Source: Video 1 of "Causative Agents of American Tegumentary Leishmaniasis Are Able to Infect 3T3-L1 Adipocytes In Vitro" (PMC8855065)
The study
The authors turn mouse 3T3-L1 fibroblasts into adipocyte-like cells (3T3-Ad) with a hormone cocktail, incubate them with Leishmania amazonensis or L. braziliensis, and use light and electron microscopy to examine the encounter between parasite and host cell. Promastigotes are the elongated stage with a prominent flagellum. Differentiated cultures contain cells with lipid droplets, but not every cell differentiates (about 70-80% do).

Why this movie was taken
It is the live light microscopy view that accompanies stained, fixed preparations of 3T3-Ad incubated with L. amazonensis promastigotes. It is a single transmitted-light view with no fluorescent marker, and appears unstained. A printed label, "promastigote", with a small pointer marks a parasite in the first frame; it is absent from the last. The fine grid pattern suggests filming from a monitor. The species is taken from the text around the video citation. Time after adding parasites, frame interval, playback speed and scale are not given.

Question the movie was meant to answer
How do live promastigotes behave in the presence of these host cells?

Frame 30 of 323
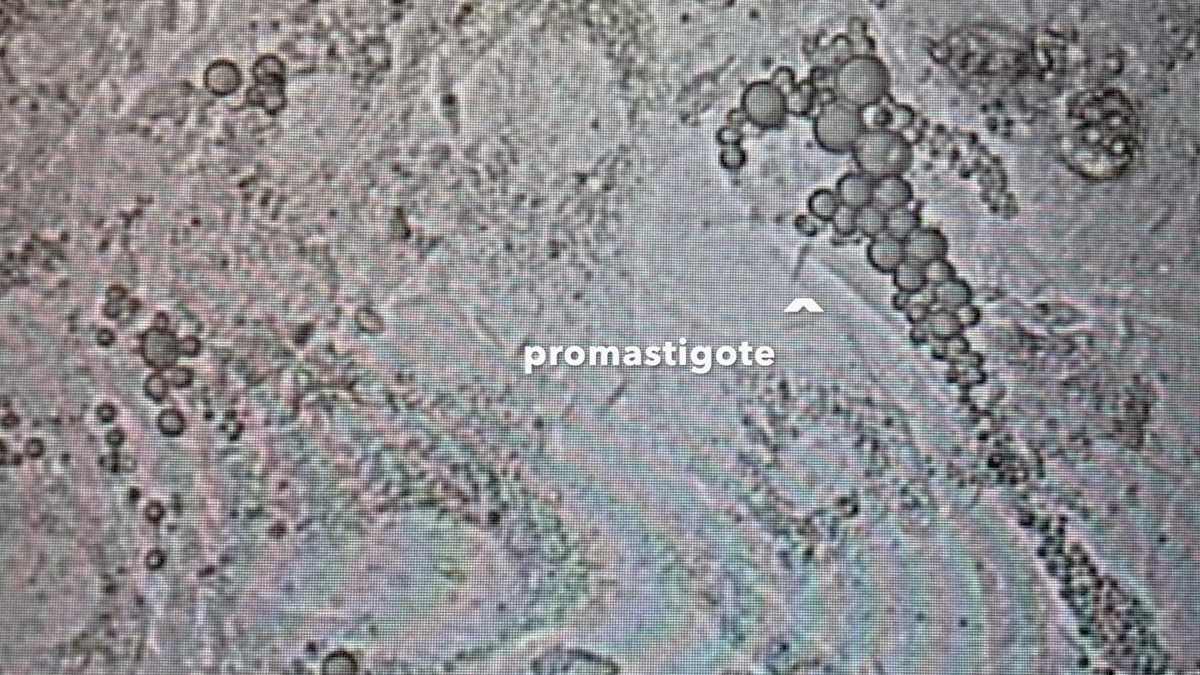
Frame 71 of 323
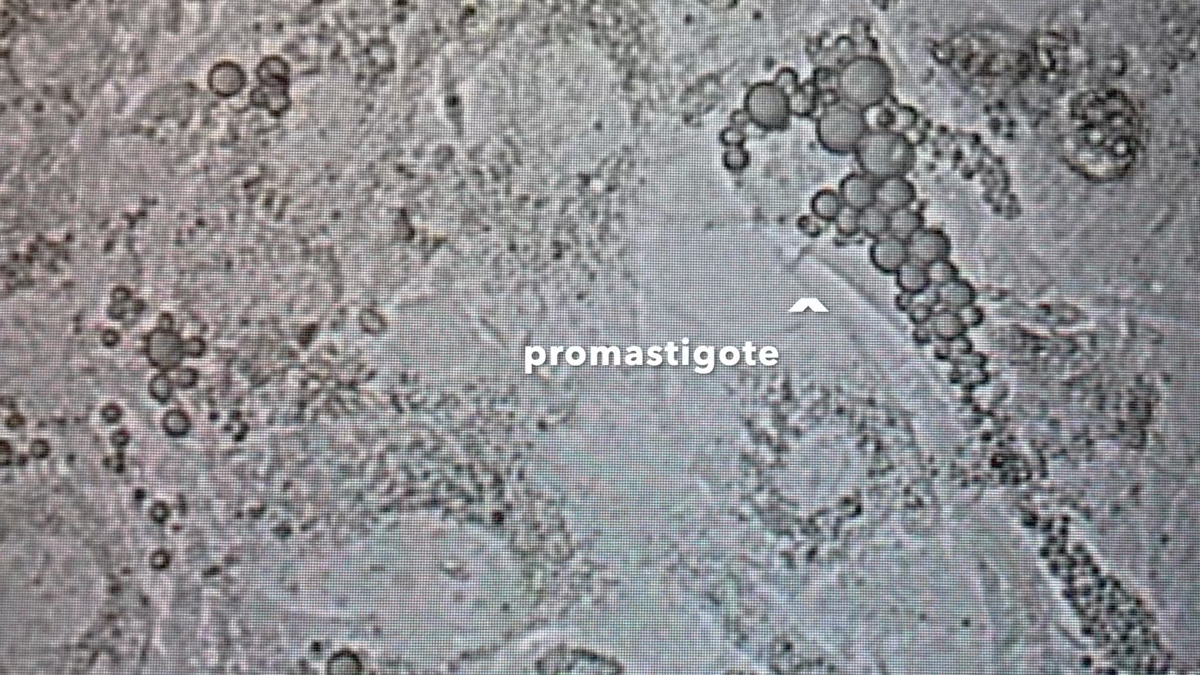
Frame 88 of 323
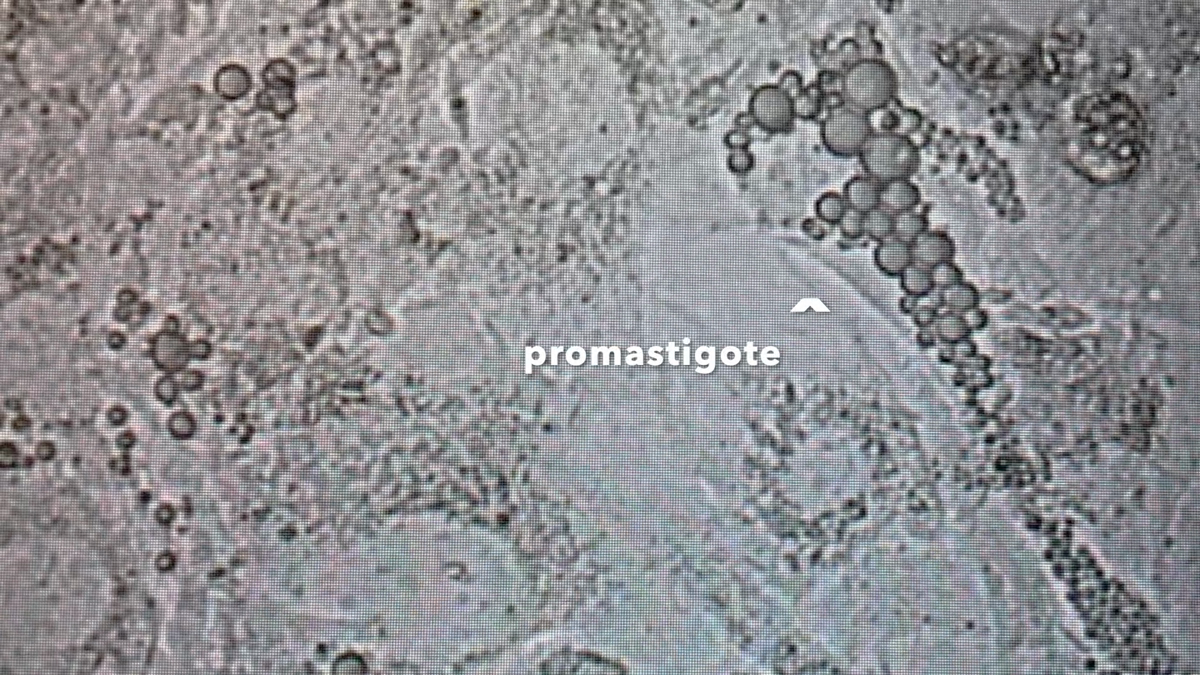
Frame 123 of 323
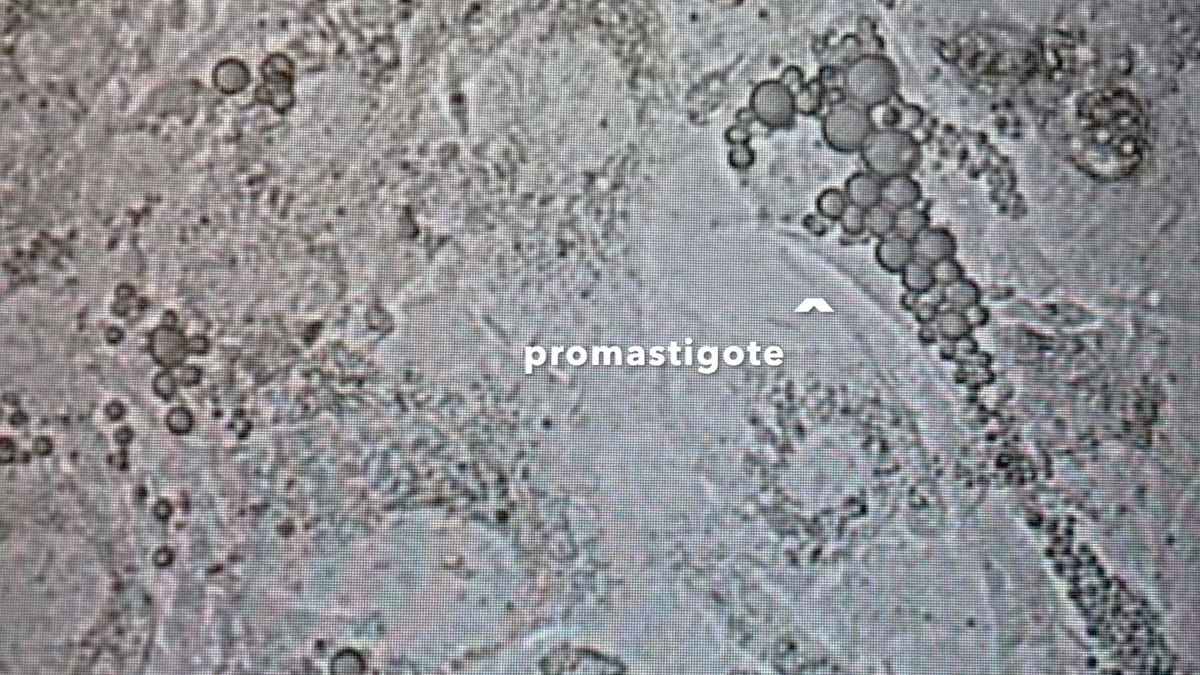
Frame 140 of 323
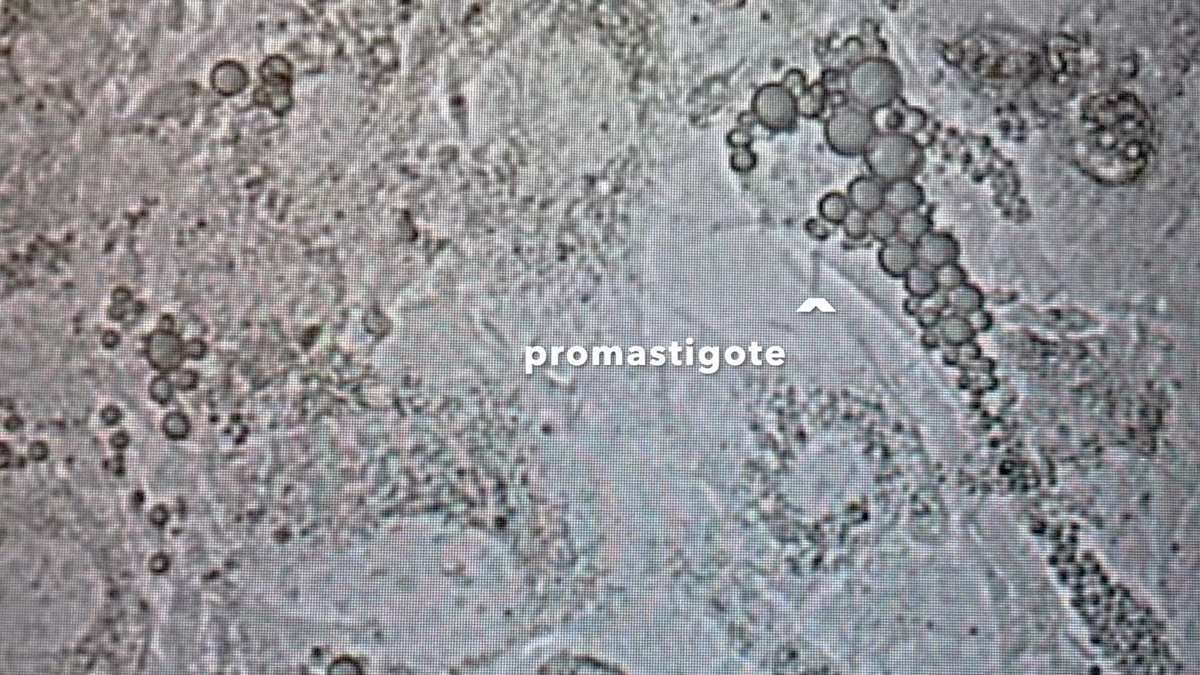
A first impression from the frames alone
The parasite pivots about one end in bouts and returns to preferred poses. Seen: the body repeatedly turns about the end nearest the small droplets without net travel. It dwells in a steep pose or along the upper stretch of the host margin (about frames 77-130 and 184-205), with fast transitions between them. Established: promastigotes normally swim, and their flagellum can attach to surfaces. Inference: the cell is held at one end and switches between a few stable orientations, rather than jittering at random as passive Brownian rotation would. Which end is held is unknown. A posterior hold with a free flagellum would be as consistent as the usual flagellum-first picture.

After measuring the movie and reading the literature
Tethered parasite swings between two resting poses
In one movie, one rod-shaped cell labelled as a Leishmania parasite stays loosely pinned near one end at the edge of a fat cell and swings about that point, spending nearly all its time in two ranges of orientation.

Decisive controls are missing: there are no killed or paralysed parasites, no labelled flagellum, no frame rate, and tracking a second rod failed. Everything below concerns one rod in one movie, with two upper visits and four crossings.

What is seen matches most of the first reader's description. After removing camera drift using neighbouring droplets, the rod was located without assuming a hinge. Its axes pass near one point (median miss 0.9 px), and that point is stable to about 3 px across three steep periods. The rod occupies a broad steep range near 260 degrees, or a narrower upper range near 165-178 degrees in frames 77-131 and 183-204. Of 323 frames, 241 are steep, 77 upper and 5 neither. A static stretch of margin varies by only 0.9 degrees with the same detector, and handheld zoom is affine, so this is real movement.

One measurement weakens the picture of a clean hinge. The visible near end shifts by about 11 px between poses, a third of the visible length, and the body slides 7 px along the margin during the first upper visit. Part may come from background subtraction, but the hold is best called loose.

Cause is untested. Planar free diffusion and planar two-well thermal hopping do not reproduce the empty gap and fast crossings. That does not establish active switching: the body nearly disappears in two crossings, so it probably tips out of focus, where projected angle can jump. Step persistence is weak. The upper pose lies along the host margin and is much quieter, which makes host geometry or a second contact the simplest inference.

Which end is held is open. Averages show no flagellum. The paper states flagellar-tip contact for this video; Figure 1B supports it in fixed cells, while Figure 1C shows a parasite with its non-flagellar end nearest the cell. Even the rod's identity rests on the printed label.

The paper reports contact but describes no swinging, and Figures 2-4 do not show it. The nearest opened result is Trypanosoma carassii anchoring by its posterior end with a free body (PMC6759355). What remains is a measured two-range swing for one Leishmania-labelled rod. Forestier et al. 2011 could not be read. I score it low.

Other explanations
1. Passive tethered rod (dead or weakly motile) moved by thermal motion or flow in three dimensions between sticky rests: about 0.3, overlapping the best explanation. For: one rod, 4 crossings, weak persistence, unknown time base, out-of-focus crossings. Against: planar two-well simulations fail.
2. Active switching between orientations that are intrinsic to the parasite, as the reader's wording may be taken: about 0.1. For: fast crossings. Against: upper pose matches host geometry, steep pose is broad, near end shifts.
3. Flagellum held versus posterior held: unresolved, about 60:40 for flagellum from source text. No flagellum is resolved in body averages; a faint extension at the free end in frames 183-190 is suggestive only and would favour a posterior hold.
4. Not a promastigote (bacterium-like rod or host process): about 0.2. Rod about 38 px against pale nuclei about 90-200 px by eye; no flagellum or clear swimmer seen. The Figure 1B parasite body is about a third of a nucleus too, so size does not settle it.
5. Camera shake, zoom or moire: rejected. Zoom up to 3% fits an affine model with about 1 px or less median residual; margin control sd 0.9 deg.

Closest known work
Nearest opened: PMC6759355 (passages). Trypanosoma carassii anchors by a small area of its posterior end to vessel wall, blood cells or glass, leaving body and flagellum free to move. Same: one-end hold with a moving body. Differs: genus, host, posterior hold shown. Left as new: only a measured two-range swing for one labelled Leishmania rod at an adipocyte edge.
PMC8855065 (source, opened): flagellar-tip contact stated, no swinging described.
PMC6333917 (opened at passages): simulated L. mexicana near walls, tip-first approach; no tethered swinging in passages read.
PMC11520290 (opened at one passage): Crithidia adheres near the flagellar base, then rounds up; no pivoting in the passage read.
PMC9024700 (opened at passages) and PMC4857439 (opened at passages): reviews; no tethered swinging in passages read.
PMC7595685 (abstract only): Leishmania asymmetric beat rotates free cells. PMC8238501 (abstract only): run and tumble in free metacyclics.
Forestier et al. 2011, Cell Host Microbe: seen only as a reference title on parasite motility during host interaction; not readable here and the likeliest place for similar behaviour.

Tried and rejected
First radial tracker had a bounded hinge search that saturated; replaced by an unconstrained rod fit. Second-rod tracking failed by jumping to a fixed host line, so there is no measured in-movie control. Apparent drift of distant droplets proved to be camera zoom. Body averages to find the flagellum were inconclusive. No clear free swimmer was found to serve as a clock. Planar free-diffusion and planar two-well thermal models both failed to reproduce the track; a three-dimensional or sticky-release model was not tried. The claim of a hinge fixed in both poses was dropped after near-end positions were measured.

